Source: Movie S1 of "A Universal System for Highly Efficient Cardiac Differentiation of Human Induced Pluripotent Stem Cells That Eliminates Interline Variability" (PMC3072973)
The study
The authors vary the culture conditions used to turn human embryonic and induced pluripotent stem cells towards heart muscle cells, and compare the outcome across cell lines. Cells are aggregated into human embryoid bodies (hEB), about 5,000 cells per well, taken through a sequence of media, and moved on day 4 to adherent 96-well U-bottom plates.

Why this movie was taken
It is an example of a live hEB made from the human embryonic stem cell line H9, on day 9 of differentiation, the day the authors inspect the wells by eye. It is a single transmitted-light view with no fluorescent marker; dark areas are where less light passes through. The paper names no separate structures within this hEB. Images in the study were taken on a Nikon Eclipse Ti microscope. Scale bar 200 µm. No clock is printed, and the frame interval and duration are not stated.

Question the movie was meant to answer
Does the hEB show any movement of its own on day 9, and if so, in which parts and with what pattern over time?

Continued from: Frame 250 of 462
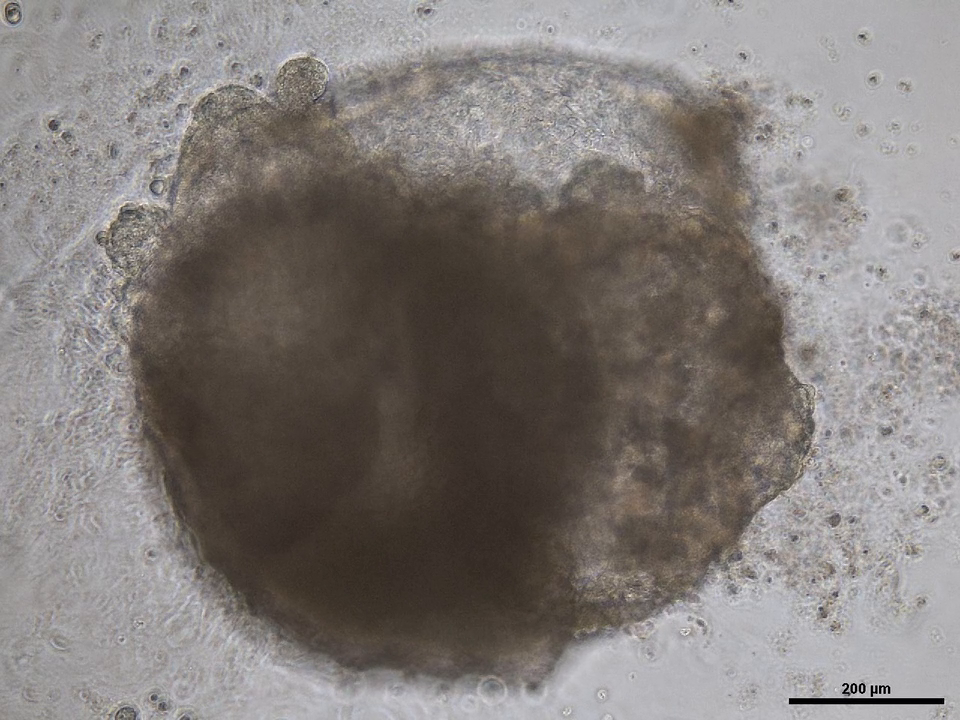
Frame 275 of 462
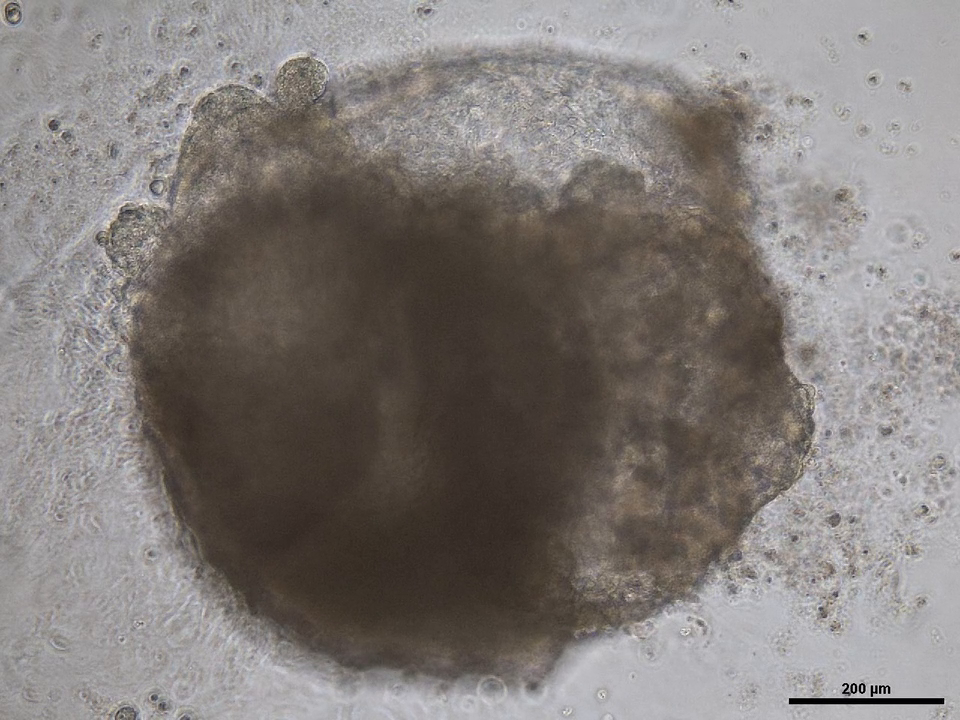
The embryoid body contracts a seventh time and relaxes. The lower margin first bulges outward by about 1 µm at 253–254, then is pulled inward from 255, by about 10 µm at 257–258, exposing more of the plastic beside it. The pale streak shifts with the mass, dimming and losing its lower flare. The upper edge of the mass rides about 8 µm into the base of the dome, which is pushed outward by about 6 µm with the little bump beside it, while loose cells outside stay put. By 263 over nine-tenths of the pull has reversed, and little changes to 275.

The start comes about 43 frames after the last, and the pull is as large as in earlier contractions. An inward pull with return is what sarcomere shortening and recoil should produce. The brief outward bulge could mean that shortening begins elsewhere and first squeezes or stretches this edge, though it is near the limit of what can be resolved. The mass moves almost bodily toward the dome, so the contracting cells probably lie in or against it, but their exact site remains hidden.

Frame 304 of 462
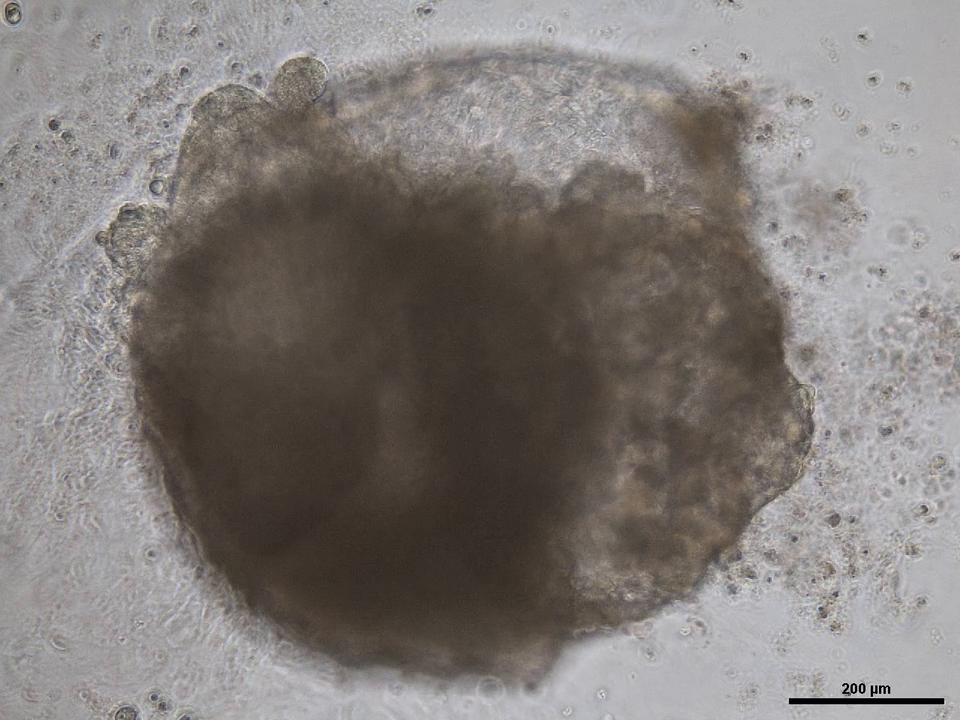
The embryoid body contracts an eighth time and has largely relaxed by frame 304. It rests until about 296; by 298 the lower margin of the compact mass is being pulled inward, the movement peaks at 300–301 at about 10 µm, and roughly nine-tenths of the margin's movement has reversed by 304. The pale streak dims and shifts with the mass, and the dome, buds and upper lobe are pushed outward while loose cells outside stay sharp. The dome's texture is still soft at 304 although most of its displacement is gone, which is mainly compression.

Contractions have so far started about 37 to 43 frames apart, a spread not much larger than the two to four frames between real image updates. Such spacing points to one dominant pacemaking focus: several uncoupled foci would probably give mixed intervals and differing patterns of movement. The same parts move by the same amounts each time, so excitation probably recruits the same coupled cells at every firing, and they spend most of each cycle relaxed.

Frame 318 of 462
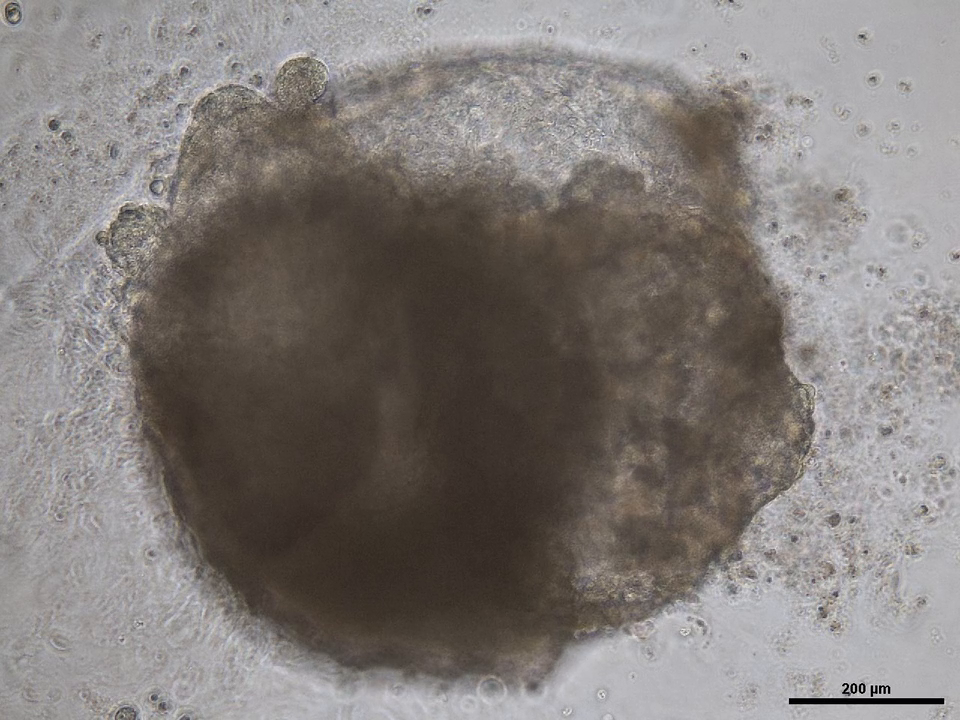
The embryoid body finishes relaxing from its eighth contraction and then rests, with no new contraction by frame 318. At 304 the lower margin, the dome and the deeper tissue are all within about 2 µm of rest, and what remains fades together over the next few frames. The pale streak regains its flared lower end by about 309, and the curved shading running from the flare toward the margin is distinct again by 311. That faint internal contrast returns later than the movement itself, probably because compression rebuilds it slowly.

Margin, mass and dome therefore recoil together within the sampling, as one elastic body released by the same muscle. No extra beat follows, as expected if one slow focus drives the coupled cells and its membrane is now drifting back toward threshold. With the last contraction starting near 298, the next is due at about 338.

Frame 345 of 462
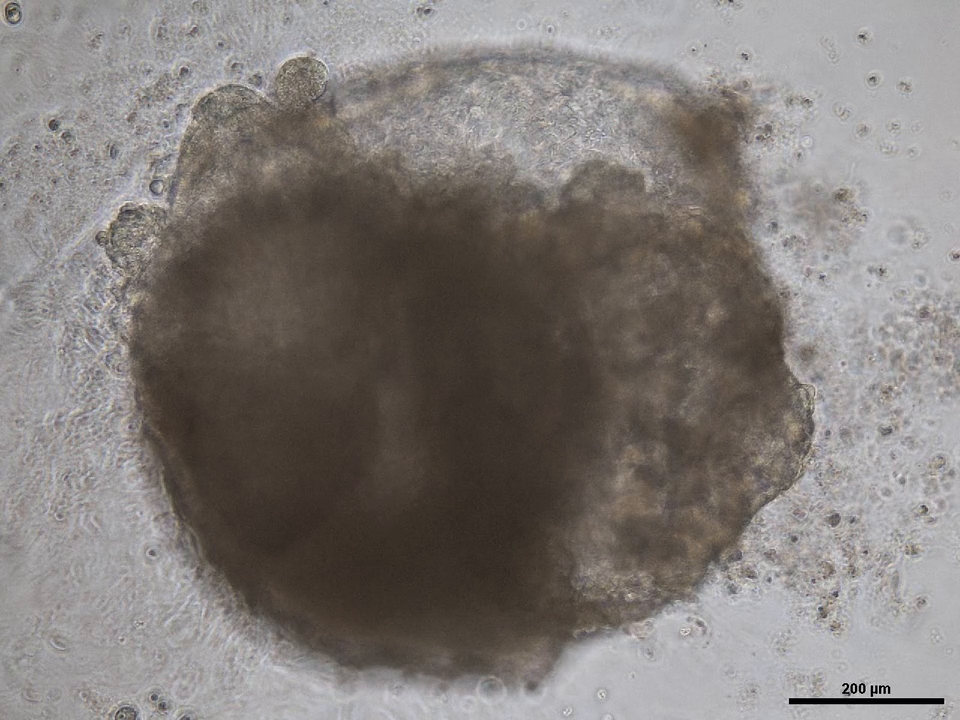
The embryoid body contracts a ninth time, almost exactly when the rhythm predicted, and is nearly relaxed at frame 345. A small movement of under a micrometre to about 1 µm appears at 334–336, and by 337–340 the lower margin of the compact mass is pulled inward by about 10 µm. The pale streak shifts with the mass, its flare shrinks and the curved shading fades; the dome, buds and upper lobe are pushed outward while loose cells outside stay sharp. By 341 about three-quarters of the margin's pull has already reversed, and by 345 the tissue is within about 1 µm of rest, with some softness left by compression.

The pull is as strong as in the earlier contractions, so the muscle shows no sign of failing. The start comes about 38 frames after the last, within the earlier spread, so the pacemaking cells probably still recharge at a steady rate and recruit the same coupled cells, with no sign of a second focus.

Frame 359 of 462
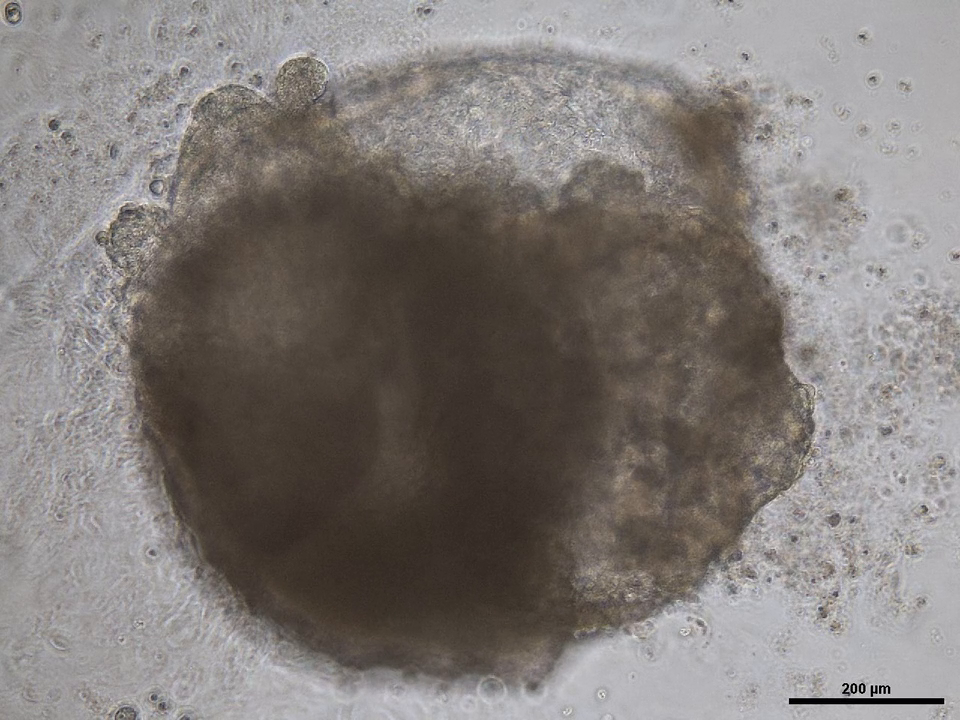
The embryoid body finishes relaxing from its ninth contraction and then rests, with no new contraction by frame 359. The pale streak in the compact mass has its flared lower end largely back by about 350 and keeps its place and length from then on. The lower margin is within a micrometre of its resting line from 345. The dome and looser lobe sharpen slightly without shifting, which is probably compression rather than muscle still lengthening.

As after earlier contractions, the tissue returns to the same shape and no extra beat follows. That suits heart muscle cells that have cleared their calcium and are waiting for the pacemaking cells to drift back to threshold. With the last full pull starting at about 337, the steady rhythm puts the next near frame 377, so this quiet stretch is expected and does not itself test the timing.

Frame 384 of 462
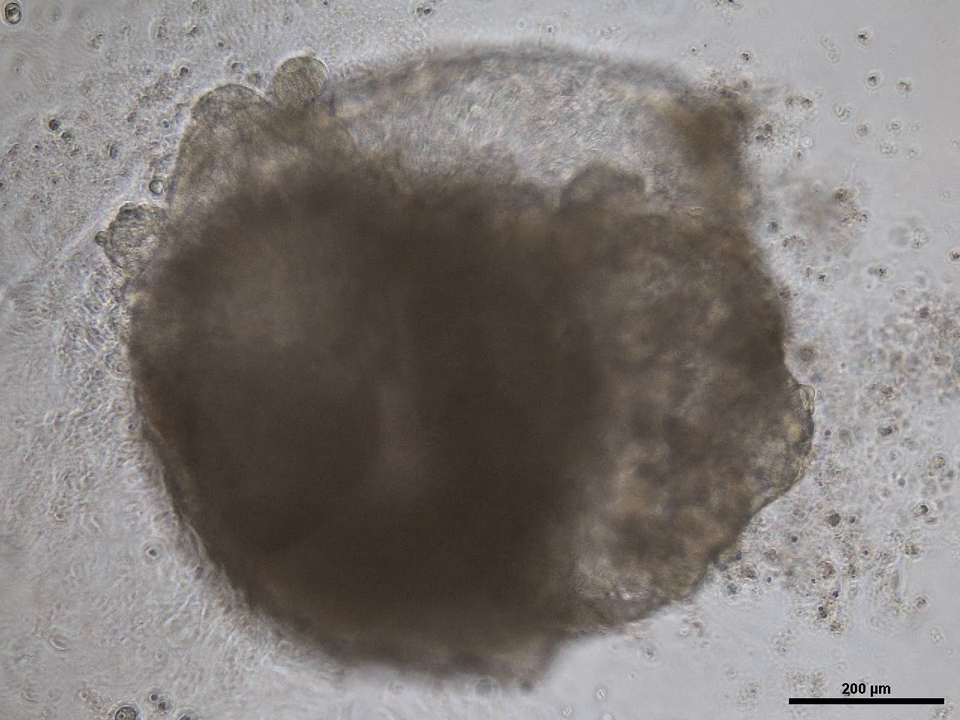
The embryoid body contracts a tenth time and is still settling at frame 384. It rests to 376; the lower margin bulges outward by less than 1 µm at 377, starts inward at 378 and is held about 10 µm in from 380 to 383. The pale streak shifts with the compact mass, dims and loses most of its flare, and the dome, buds and upper lobe are pushed outward while loose cells outside stay sharp. By 384 more than half of the margin's pull has reversed, the streak is brighter, and its flare is incomplete.

The strength, the parts involved and their directions match the earlier contractions. The start comes about 41 frames after the last, so one slow pacemaking focus probably still recruits the same coupled muscle cells, with no sign of failing, accelerating or handing over to another. The small outward bulge just before the pull has now been seen more than once, which makes it likelier that part of the tissue begins to shorten before this edge is drawn in, although it is barely resolvable.

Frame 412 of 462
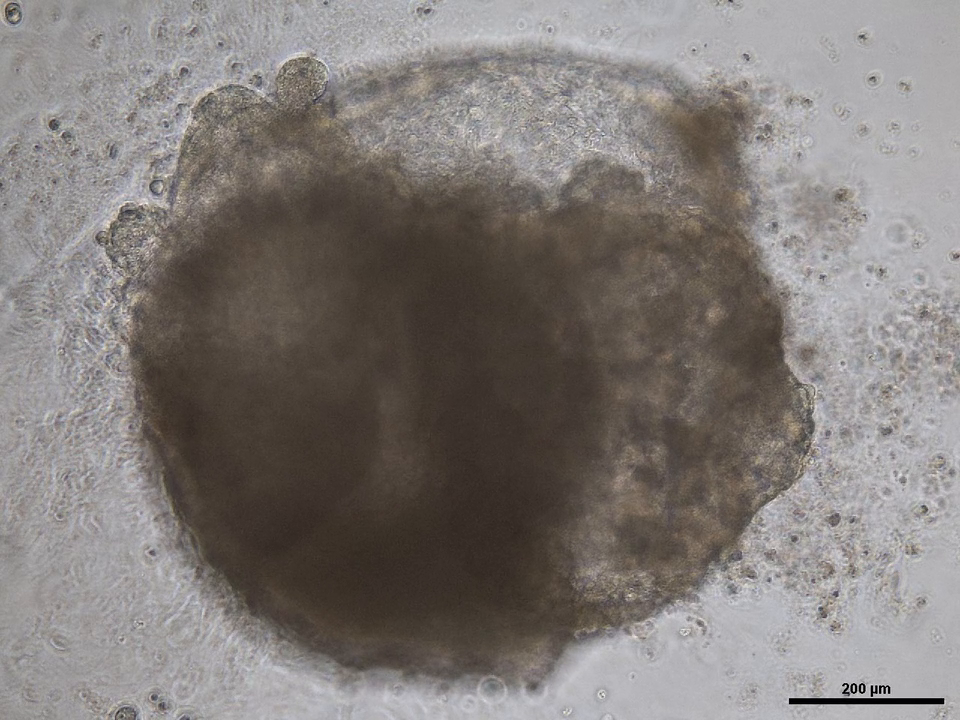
The embryoid body finishes relaxing from its tenth contraction and then rests, with no new contraction by frame 412. By 389 the pale streak in the compact mass has its flared lower end back, the curved shading running from it toward the margin is distinct again, and the lower margin is within about 1 µm of its resting line. All three then stay put, while the dome and looser lobe regain fine texture without any further directed movement.

The visible contraction therefore lasts about 8 to 11 frames of each roughly 40-frame cycle, so the contractile cells spend most of it slack. Relaxation probably ends once calcium has been pumped away and the passive tissue has recoiled; the long remainder would be the pacemaking membrane's slow drift to threshold. No extra beat interrupts that pause, which still argues against a second independent focus strong enough to move the tissue. With the last contraction starting at about 378, the next is due near 418.

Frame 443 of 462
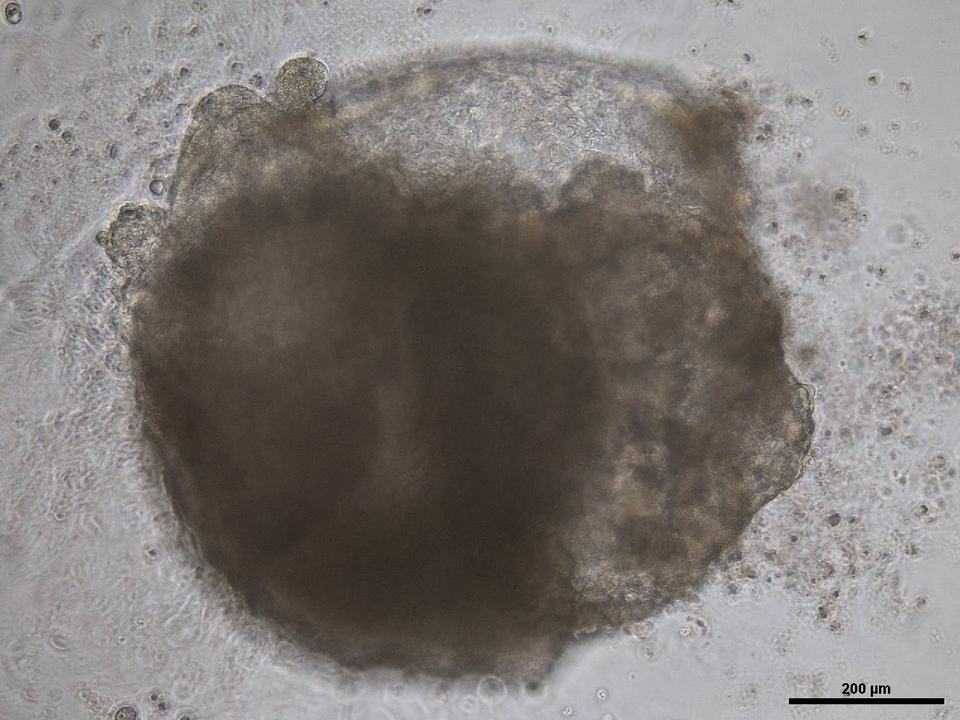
The embryoid body contracts an eleventh time, on schedule, and relaxes fully. It rests to 418; a movement of about 1 to 2 µm appears at 420, and by 422–426 the lower margin is pulled inward by about 10 µm. The pale streak dims, loses much of its flared lower end and shifts with the compact mass, and the dome, buds and upper lobe are pushed outward, while loose cells outside stay comparatively sharp. By 427 about three-quarters of the margin's pull has reversed; the tissue is close to rest by 431–433 and stays there to 443.

The gap from the previous start is about 42 frames, and the same parts move with no loss of strength, so one pacemaking focus probably still drives the same coupled muscle cells. They can evidently clear calcium and recover in time for each firing. With starts about 40 frames apart, another contraction is due at about 460, at the very end of the movie.

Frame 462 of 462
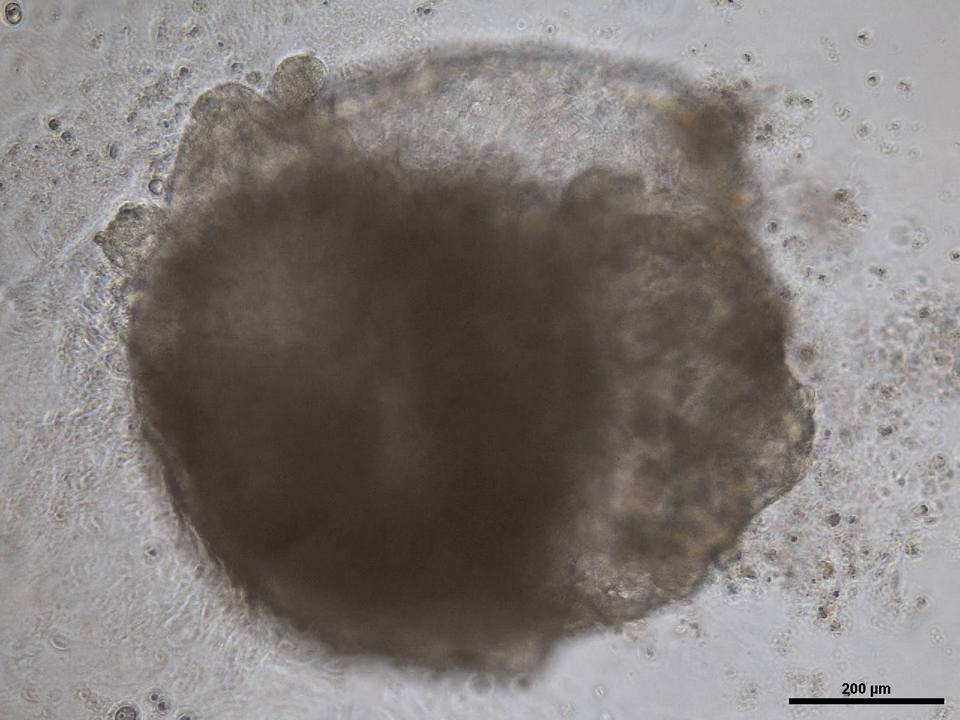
The embryoid body begins a twelfth contraction, and the movie ends before it relaxes. The tissue rests to 458. At 459 the lower margin is already being drawn inward and the dome and looser lobe smear obliquely; by 461–462 the margin has moved about 10 µm, nearly the full extent of earlier contractions, and the streak has dimmed and lost most of its flare. The compact mass rides toward the dome, and the buds near it shift about 5 µm outward, while loose cells outside stay put. The pull takes at least two to three frames to develop, so shortening is fast but not instantaneous.

The gap of about 37 to 39 frames fits the earlier spread within sampling. Movement is largest in the compact mass and recurs about every 40 frames with long rests, using the same parts with the same strength each time. This best fits spontaneously beating, coupled cardiac cells driven by one slow focus. Without a marker their identity and exact site remain inferred, and tilting of the body could contribute to the outward shift of the buds and dome.

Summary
This human embryoid body behaves as a small, spontaneously contracting tissue. The likeliest mechanism is a pacemaking group of immature heart muscle cells that depolarises slowly, fires and excites coupled neighbours; calcium then drives shortening, and its removal plus elastic recoil restores shape. In comparable stem-cell-derived cardiomyocytes both calcium entry and store release and reuptake are needed (PMC3069979). Contractions peak near frames 20, 59, 97, 135, 176, 215, 258, 300, 338, 381 and 424, and a twelfth starts at 459 and is unfinished at 462. They start about 40 frames apart (roughly 37–44) and last about 8–11 frames; the margin then returns to the same resting line, so the tissue neither remodels nor drifts visibly. The strength does not change measurably: the lower margin is pulled in by about 10 µm each time. Compression mainly delays the return of fine texture; the movement itself is real.

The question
Yes, the hEB moves on its own on day 9, and the movie answers this clearly: twelve contractions with long rests. The lower margin of the compact mass and the streak inside it move furthest, about 10 µm or slightly more, toward the dome. The mass's upper edge moves about 8 µm into the dome's base, and the dome, nearby buds and upper lobe are pushed outward by 5–6 µm. The flank beside the spread cells moves less than 1 µm, and loose cells well outside do not move. Location is only partly answered: thick tissue hides which cells shorten and which are dragged. Beats per minute cannot be given without the frame interval, and cardiac identity is inferred.

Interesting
Every contraction uses the same parts in the same directions, which could mean one dominant focus. The small differences between intervals are close to the two to four frames between real image updates, so genuine beat-to-beat variation cannot be judged. In the study's companion voltage and calcium movies of H9 hEBs, activity crosses the field in about 30–60 ms, from the same side on each beat, as coupled cells led by one site would do; whether those bodies were paced is not stated in the movies. I am confident of the rhythm here, less of a single focus. Fast calcium or voltage imaging of this hEB would map the origin; blocking If or gap junctions would test pacemaking and coupling.

The compact mass moves almost bodily toward the dome, with its lower edge travelling only a few micrometres further than its upper edge, and the lower edge often bulges outward by about 1 µm just before it is pulled in. Shortening may therefore begin elsewhere and drag or squeeze this edge, but tilting or lifting of the whole body could look similar, and the bulge is near the limit of resolution. Confidence is low to moderate; fast volumetric imaging with sarcomere staining would test it.

A thin-walled, probably fluid-filled dome adjoins the beating mass. It may be an endoderm-like cyst: mouse cystic embryoid bodies express embryonic endoderm markers (PMC4454777), and more endoderm went with more and faster beating in human embryoid bodies (PMC5253508). For this hEB it is a guess. Staining for SOX17, FOXA2 and cardiac troponin T, then comparing cystic and non-cystic hEBs, would test it.

